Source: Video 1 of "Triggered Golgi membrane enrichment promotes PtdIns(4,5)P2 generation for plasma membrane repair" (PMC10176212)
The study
The authors puncture the large syncytial epidermal cell hyp7 of living young adult C. elegans with a needle, image fluorescent markers before and after wounding, and study the membrane lipid PtdIns(4,5)P2 and related lipids, enzymes and organelles during membrane repair.

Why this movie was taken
It is the baseline recording, before any wound. The animals carry Pcol-19-PH::GFP (zjuSi175): the PH domain of PLC-δ1 fused to GFP, expressed in the epidermis from the col-19 promoter. Green reports PtdIns(4,5)P2. One panel, a single confocal plane (spinning disk), worm immobilised with levamisole on agarose. The printed clock runs from 00:00:00 to 00:09:58, read as h:min:s. The caption gives a 30 s interval, but the clock and about 300 distinct frames suggest about 2 s; this is unresolved. Scale bar 10 µm. The caption and frames do not name the structures in view.

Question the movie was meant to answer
How is the PH::GFP signal distributed in the unwounded epidermal cell, and does it change over about 10 min?

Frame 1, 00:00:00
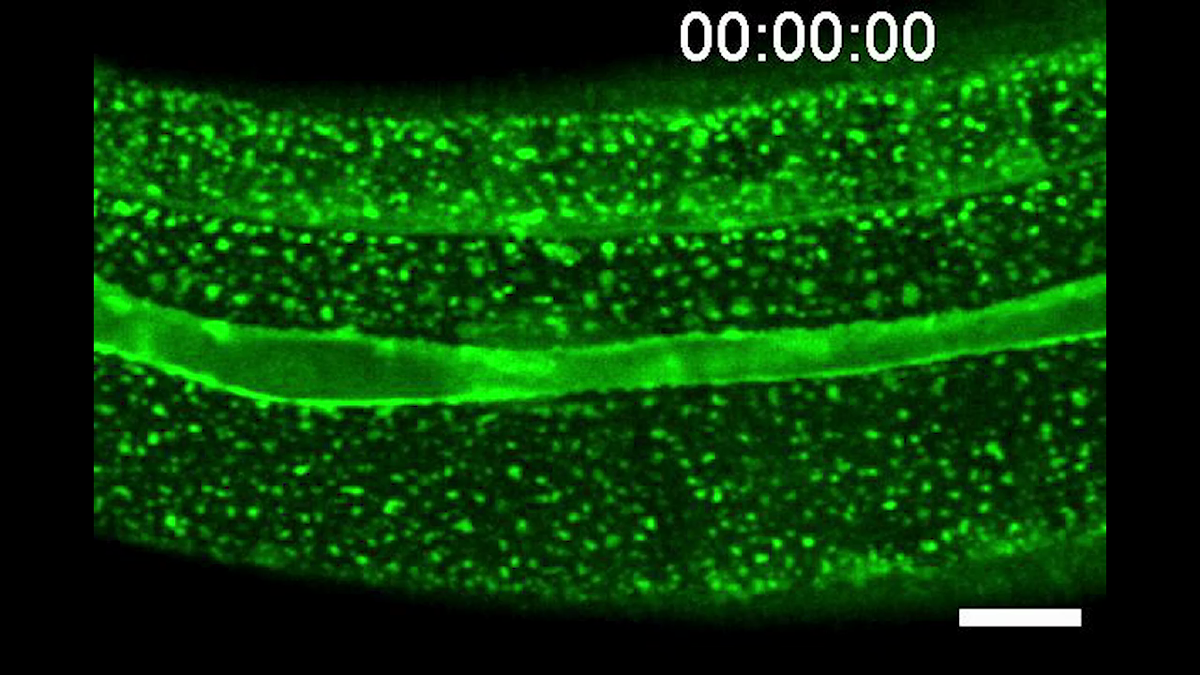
The epidermis of this young adult is largely one giant syncytium, hyp7, which secretes the cuticle from its apical membrane and contacts body-wall muscle across its thin basal regions. Its plasma membrane maintains PtdIns(4,5)P2 on the cytosolic leaflet through continual lipid kinase and phosphatase activity; in other cells this lipid anchors actin regulators and supports endocytosis and exocytosis. PH::GFP binds its headgroup, so local signal reports accessible lipid, although extra membrane from folds and unbound cytosolic probe also contribute. The study will ask how this lipid system responds when a needle breaches the membrane; this recording supplies the resting state.

Here the intact epidermis holds the probe in many discrete puncta over a dimmer background, across the territory on both sides of a continuous longitudinal band. That band is probably the seam syncytium, with hyp7 flanking it: its sharp, bright edges fit lateral membranes seen edge-on, and its diffuse interior fits cytosolic probe or membrane grazing the focal plane. A fainter line parallel to it, with more diffuse signal on one side, may mark the edge of a muscle quadrant. The puncta could be membrane folds, PtdIns(4,5)P2-rich domains or endocytic structures; one plane cannot distinguish these, nor show whether they are stable. No large ring or focal accumulation suggests a wound.

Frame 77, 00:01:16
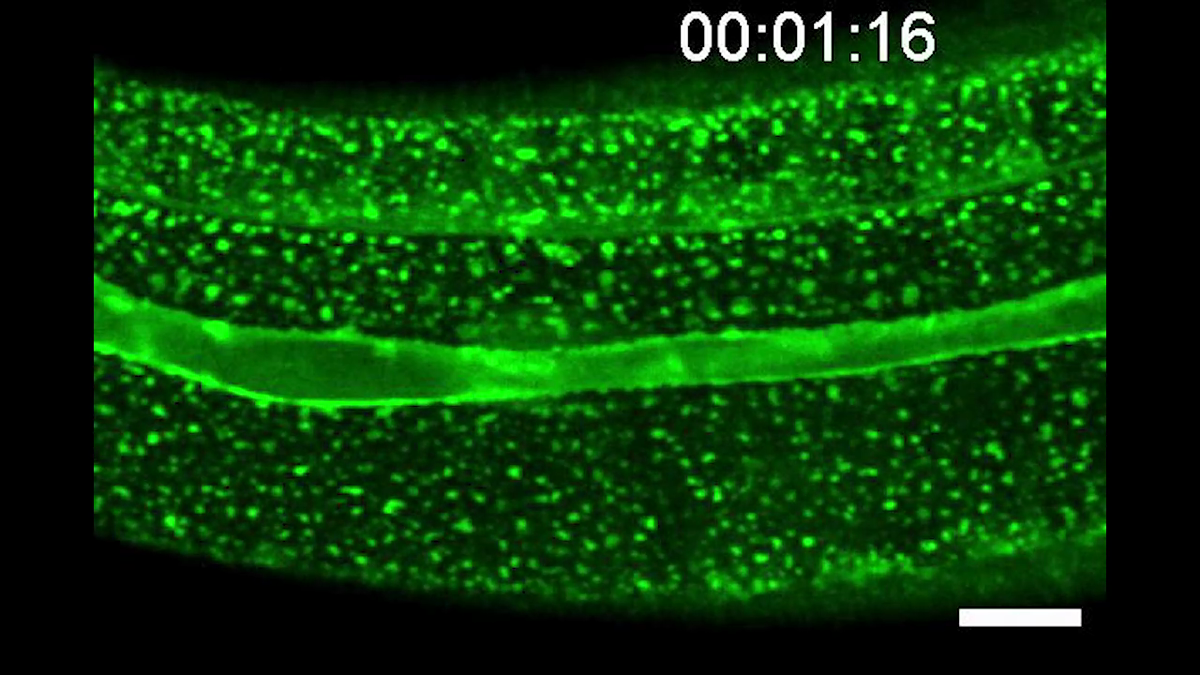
The unwounded epidermis holds its PtdIns(4,5)P2 pattern essentially fixed over this minute: individual puncta, including an open, C-shaped one, keep their positions and shapes, as do the edges of the probable seam and the line at the possible muscle margin. There is no obvious overall loss or gain of PH::GFP signal.

That persistence is informative. In other cells, PH domains leave and rebind the membrane within seconds, so lasting puncta probably mean that the underlying lipid or folded membrane endures while probe molecules exchange. It also argues against most puncta being freely moving endosomes or individual clathrin pits, which typically last about a minute or less. Anchored membrane folds now look more likely; meisosomes, stacked apical folds described in hyp7 beneath the cuticle, are one candidate. Stable PtdIns(4,5)P2-rich domains or docked compartments remain possible. Steady signal fits balanced lipid synthesis and breakdown, but does not measure turnover.

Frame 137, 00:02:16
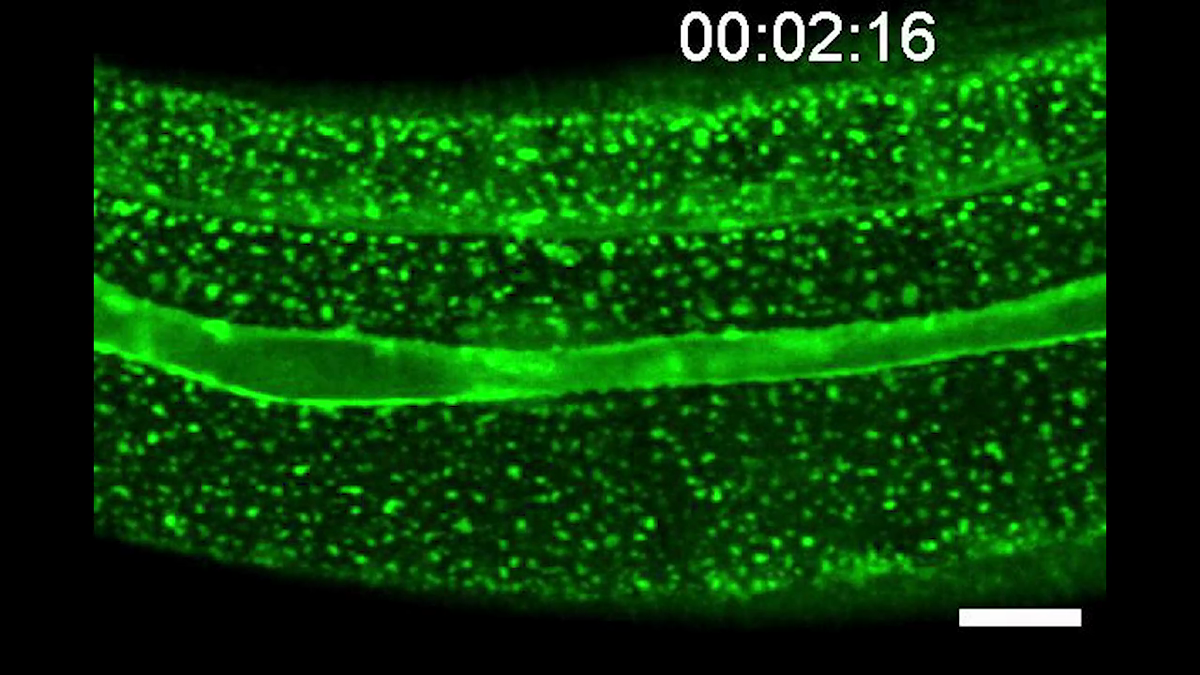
The resting epidermis still holds its PtdIns(4,5)P2 pattern. The same puncta flank the probable seam at 02:16 as at 01:16, and the brighter patches inside the seam also persist, so its interior is not visibly reorganising. I see no puncta clearly travelling, fusing or dispersing.

One region does change: along the curved flank of the worm, beyond the possible muscle margin, PH::GFP becomes about 8% brighter and its outer boundary creeps outward by roughly 0.1 µm. Existing puncta brighten there and none clearly appears, so the animal has probably rolled or shifted slightly in focus, bringing more of the steep surface into the plane. Local lipid synthesis is less likely, though not excluded.

The diffuse signal between puncta elsewhere is steady. In other cells, strong phospholipase C activation cleaves PtdIns(4,5)P2 and sends the PH probe from membrane into cytosol within seconds; no such shift is visible here, so large-scale lipid breakdown is unlikely. That matters as a baseline because phospholipase C-β (EGL-8), activated through Gαq, is required for this epidermis's calcium response to wounding (PMC7855202).

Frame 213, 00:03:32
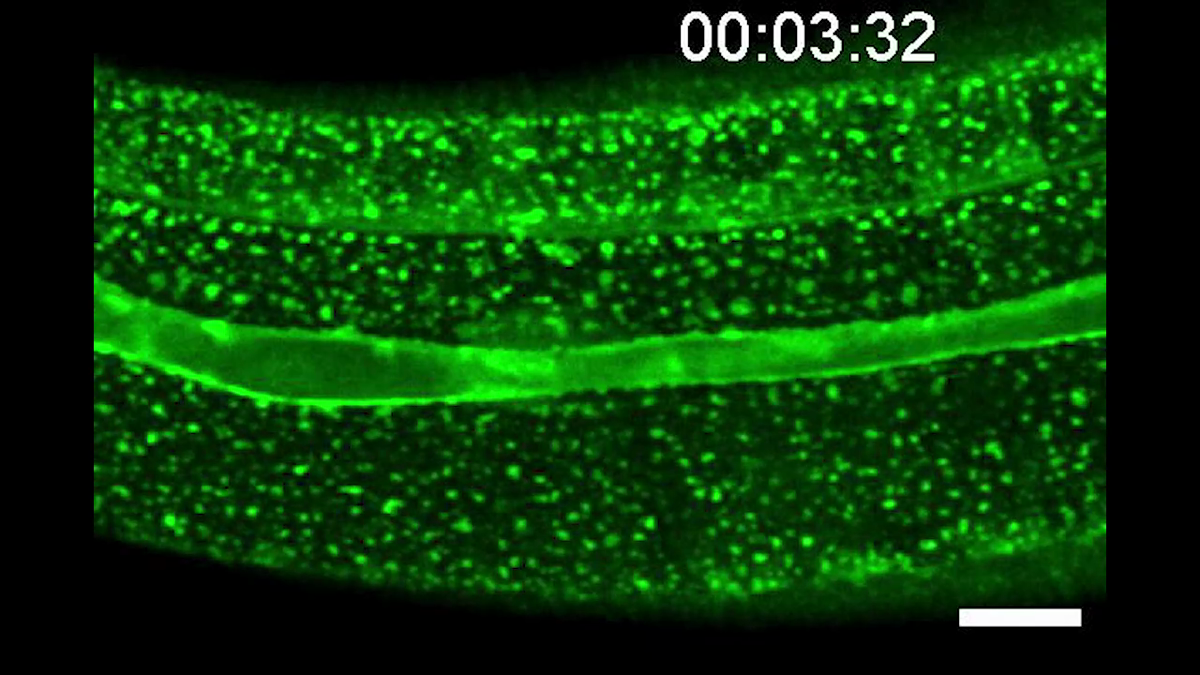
The unwounded epidermis still shows no visible remodelling of its PtdIns(4,5)P2 pattern. From 02:16 to 03:32 the same puncta, including the open C-shaped one and the row along the possible muscle margin, keep their places and shapes. The edges and interior patches of the probable seam persist as well. Small brightness differences are no larger than flicker, and PH::GFP does not obviously fade or shift into the diffuse pool.

What this adds is that neighbouring puncta keep their spacing, so the membrane bearing them is neither flowing nor stretching noticeably. If they lie on the apical surface, attachment to the overlying cuticle could hold them in place, as expected for meisosomes, though levamisole also limits body movement. A docked compartment could look just as still. If the real frame interval is longer than the clock implies, the puncta are more durable still, but brief endocytic events would be easier to miss.

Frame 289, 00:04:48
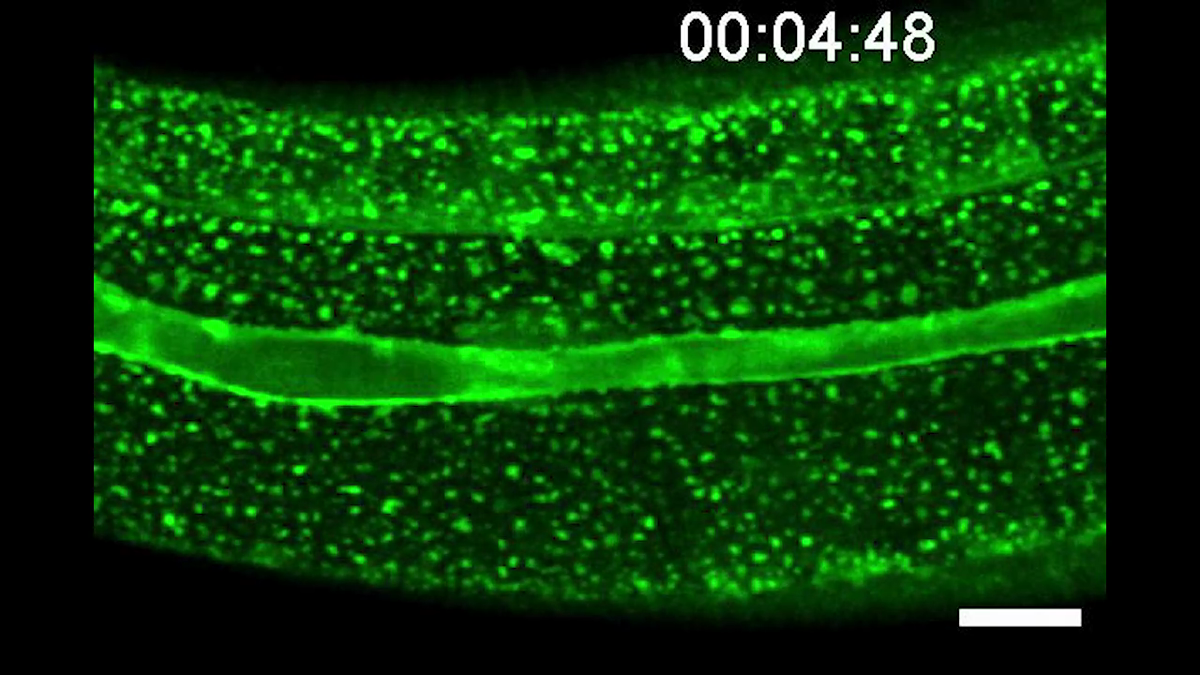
The resting epidermis continues to maintain its PtdIns(4,5)P2 pattern, with no visible remodelling from 03:32 to 04:48. The puncta and both seam edges persist, and any brightness differences remain within flicker.

The persistent puncta are not all alike. Many are small and bright, whereas some between the possible muscle margin and the seam are broader and dimmer, and both kinds stay put. They may be two structures, such as compact folds and docked compartments, or one structure caught at different depths; a single plane cannot separate these.

The stronger diffuse PH::GFP on the far side of the possible muscle margin is equally steady, so it probably reflects local anatomy rather than a passing signalling response. It is strongest in a strip about 2–3 µm wide along the margin and weaker farther out. Where hyp7 thins over muscle, its apical and basal membranes come close enough for both to contribute to one optical section; because the body surface also curves, the plane probably meets them best only along that strip. More accessible lipid there is an alternative this probe alone cannot exclude.

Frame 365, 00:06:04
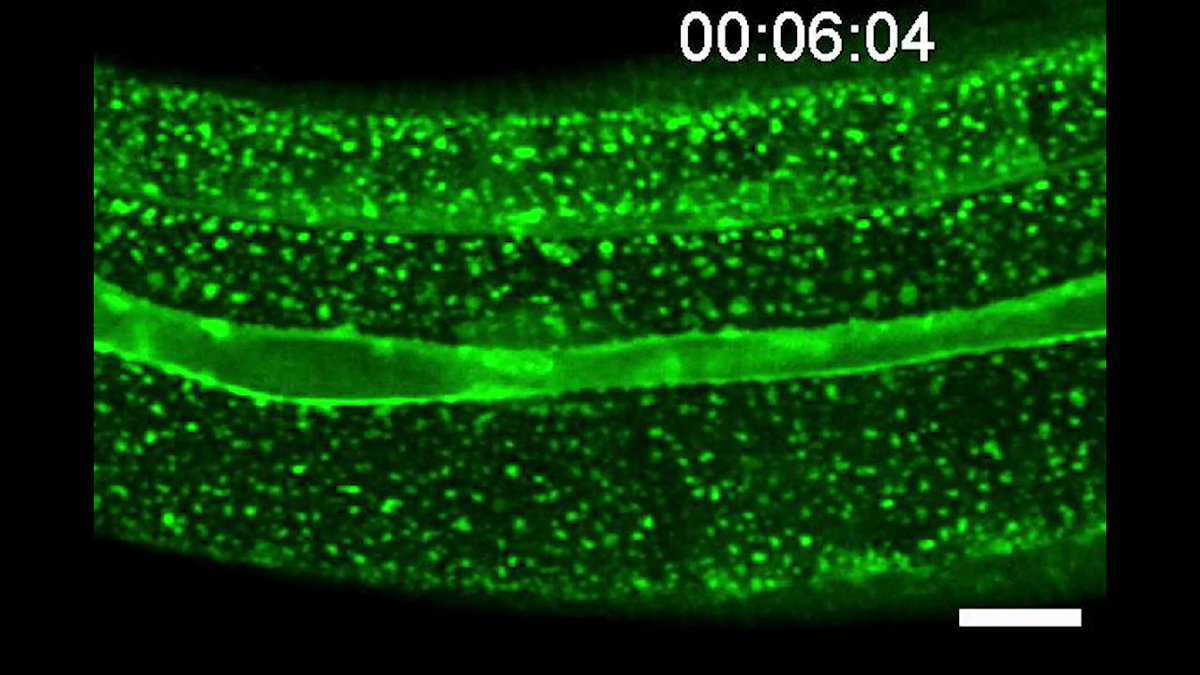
The unwounded epidermis keeps its PtdIns(4,5)P2 distribution unchanged from 04:48 to 06:04. The small bright puncta, the broader dim ones and the C-shaped structure remain in place, and brightness differences stay within flicker.

The borders of the probable seam are equally quiet. The edge facing the possible muscle margin carries small bright thickenings and tooth-like irregularities; the opposite edge is brighter and smoother for long stretches but has a few short spurs and teeth too. All persist. If this is the seam–hyp7 boundary, these are probably local folds in the lateral membranes, held by junctions, rather than active ruffles, which in other cells change within seconds to a minute. Lipid-rich spots in an otherwise flat membrane would look similar.

Six minutes of stability is a useful comparison because, after laser wounding of this epidermis, PH-labelled domains are lost around the wound and reorganise within 15–30 s, and an actin ring forms by about 5 min (PMC7043892). The resting pattern shows neither loss nor regrouping of domains on that timescale, although lipid turnover itself remains unmeasured.

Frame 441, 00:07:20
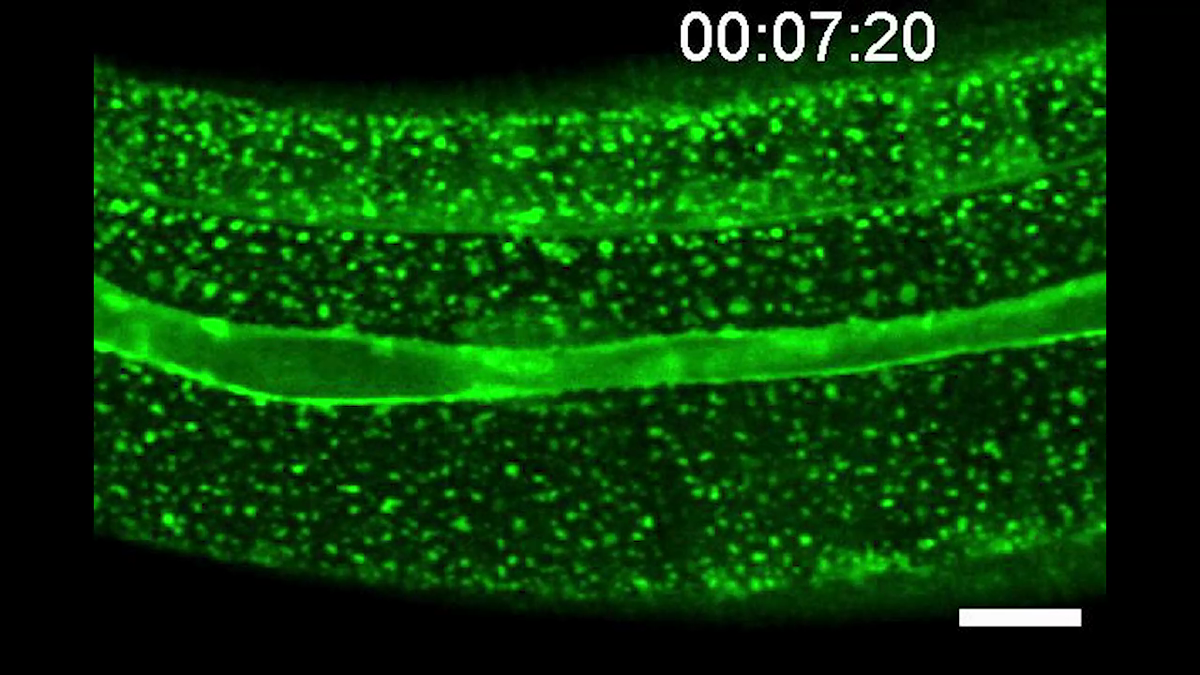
The intact epidermis leaves its PtdIns(4,5)P2 pattern unchanged from 06:04 to 07:20: puncta, the possible muscle margin and the seam borders all persist, with only flicker-sized brightness differences between these two times.

The lasting contrast between compartments is informative. The flanking territory, probably hyp7, carries roughly five times as many puncta per area as the probable seam, which has a diffuse interior with a few broad patches and bright edges. Both contain PH::GFP, so the puncta are unlikely to be simple probe aggregates, which would probably form in both. Instead, the two syncytia probably organise their membranes differently. This fits meisosomes, which are present in hyp7, absent from seam cells and labelled by a PH-PLCδ1 probe (PMC10010689). They are also largely missing over muscle, however, and puncta here are just as dense beyond the possible muscle margin; either that line is not the muscle edge or some puncta are something else. The plane may also cut the seam deeper and miss apical puncta there.

Since the start, PH::GFP has dimmed by about 5–7% across the flanks on either side of the seam, in puncta and background alike. Mild bleaching or a small focal shift fits this better than lipid breakdown, which should move probe from puncta into the background. No focal, wound-like response has appeared.

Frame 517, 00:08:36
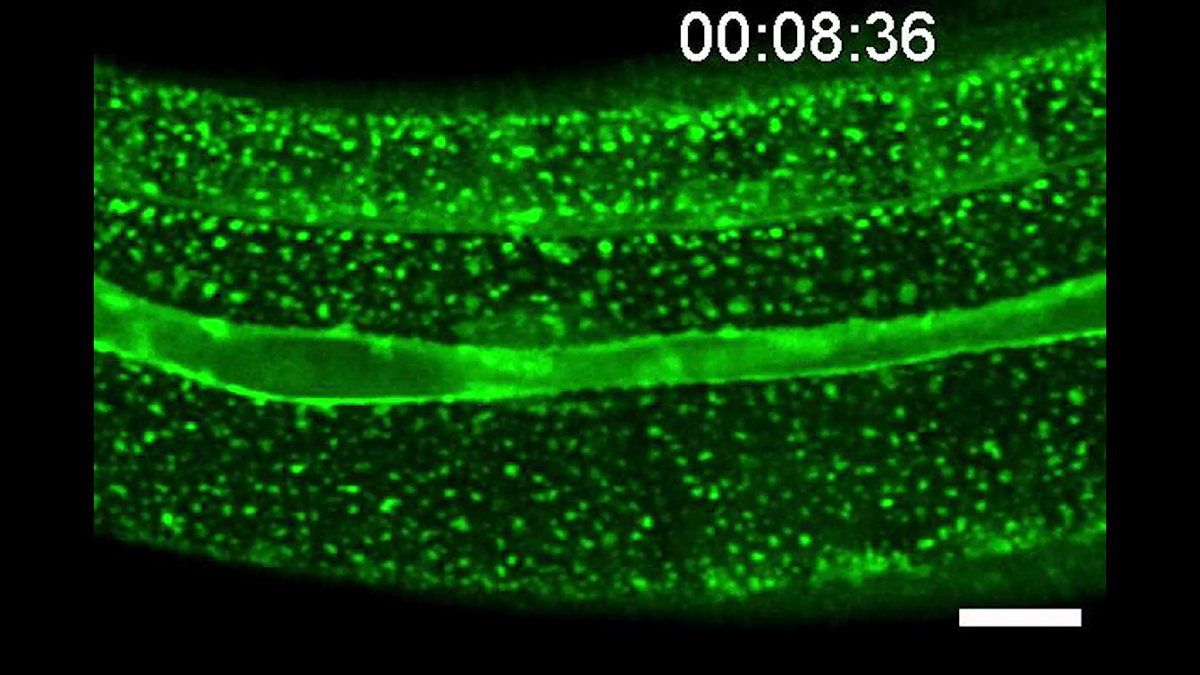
The resting epidermis still holds its PtdIns(4,5)P2 pattern from 07:20 to 08:36. The puncta, the C-shaped structure, the possible muscle margin and the toothed seam border all persist, with only flicker-sized brightness differences.

One further feature helps interpret the diffuse signal. Over the probable muscle, near the C-shaped structure, PH::GFP rises about twofold from a dim patch to a brighter one over roughly a micrometre, a step present from the start that has drifted slightly along with the neighbouring puncta. It therefore belongs to the tissue, although video compression may exaggerate its straight, squared outline. If this is all hyp7, no cell boundary would hold free probe on one side, and unbound probe should spread across a few micrometres within seconds. The step probably reflects fixed anatomy, such as epidermal thickness or where the basal membrane enters the optical section, perhaps following the underlying muscle. A confined region of lipid-rich membrane is possible, but would need a diffusion barrier or sustained local synthesis.

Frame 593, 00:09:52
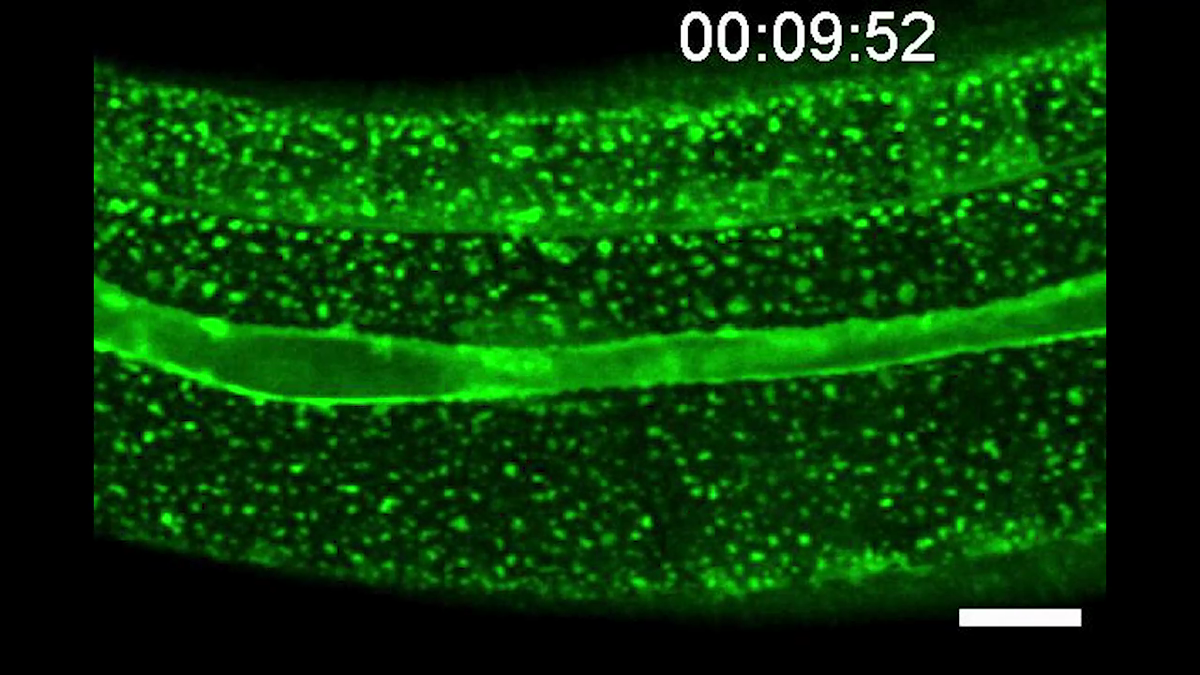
The intact epidermis ends this interval with the PtdIns(4,5)P2 pattern it began with. From 08:36 to 09:52 the puncta, the C-shaped structure, the step over the probable muscle and both seam borders stay in place relative to one another, with only flicker-sized brightness differences.

Over nearly ten minutes by the clock, about 97% of puncta in the two flanks beside the seam can be matched to one present at the start, while the tissue as a whole drifts only about 0.3 µm. PH::GFP has dimmed by about 7–10% in those flanks, puncta and background together, but has gained about 10% along the worm's curved flank. Such an uneven change fits slight bleaching plus a small roll or focal shift better than lipid loss or new lipid. The simplest reading is a fixed membrane architecture with lipid synthesis and breakdown in balance, although slow turnover would look the same. Whether the puncta are truly enriched in PtdIns(4,5)P2 or simply contain more folded membrane remains open; a general membrane marker or a PH domain unable to bind the lipid would help separate these.

In a wounded animal from the same study, PH::GFP gathers around the hole and keeps building for about 45 minutes. Nothing like that begins here, but this baseline covers only the early part of that time course.

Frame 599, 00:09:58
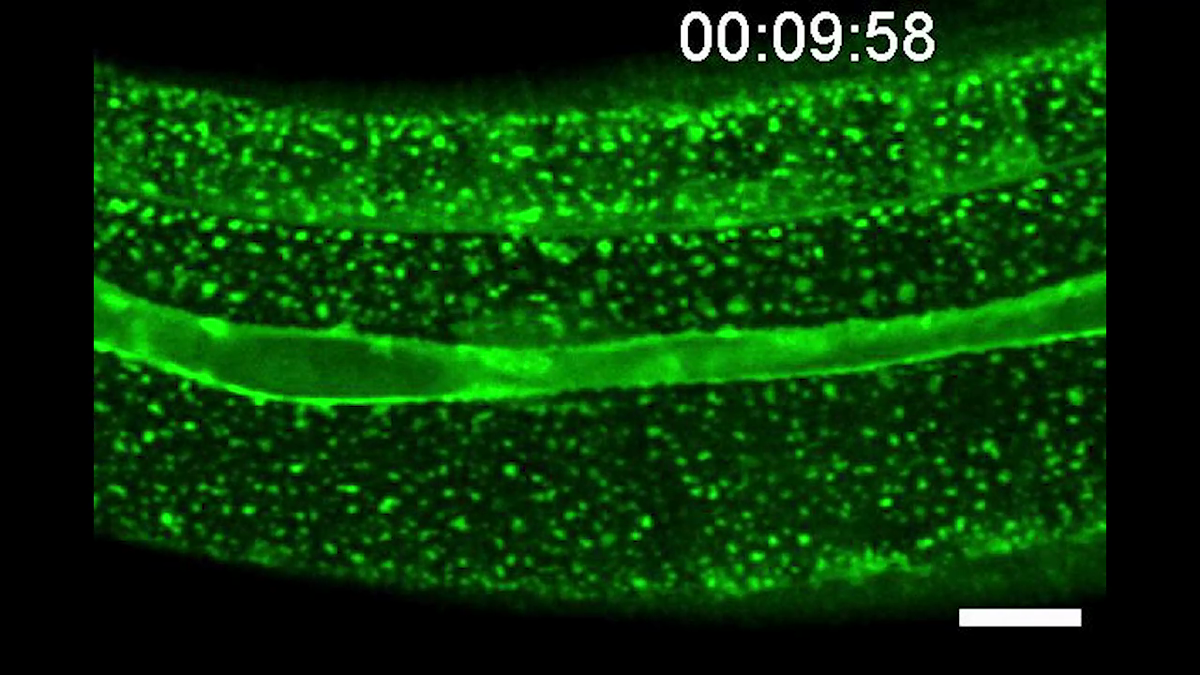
The unwounded epidermis shows no visible change in its PtdIns(4,5)P2 pattern over these last six seconds. The puncta in probable hyp7, the C-shaped structure and both borders of the probable seam keep their places, and brightness differences stay within flicker. By the clock, this interval is comparable to the seconds over which PH domains exchange on membranes in other cells (PMC2755470). Individual probe molecules may therefore be turning over while the sites that hold them stay put, although exchange itself is not visible here. If the caption's 30 s interval is right, six seconds may not even contain a new exposure, so this stillness adds little to the earlier intervals.

The baseline conclusion rests on the longer comparison: the intact epidermis keeps a durable punctate pattern and shows no sustained focal PH::GFP accumulation of the kind seen around a wound.

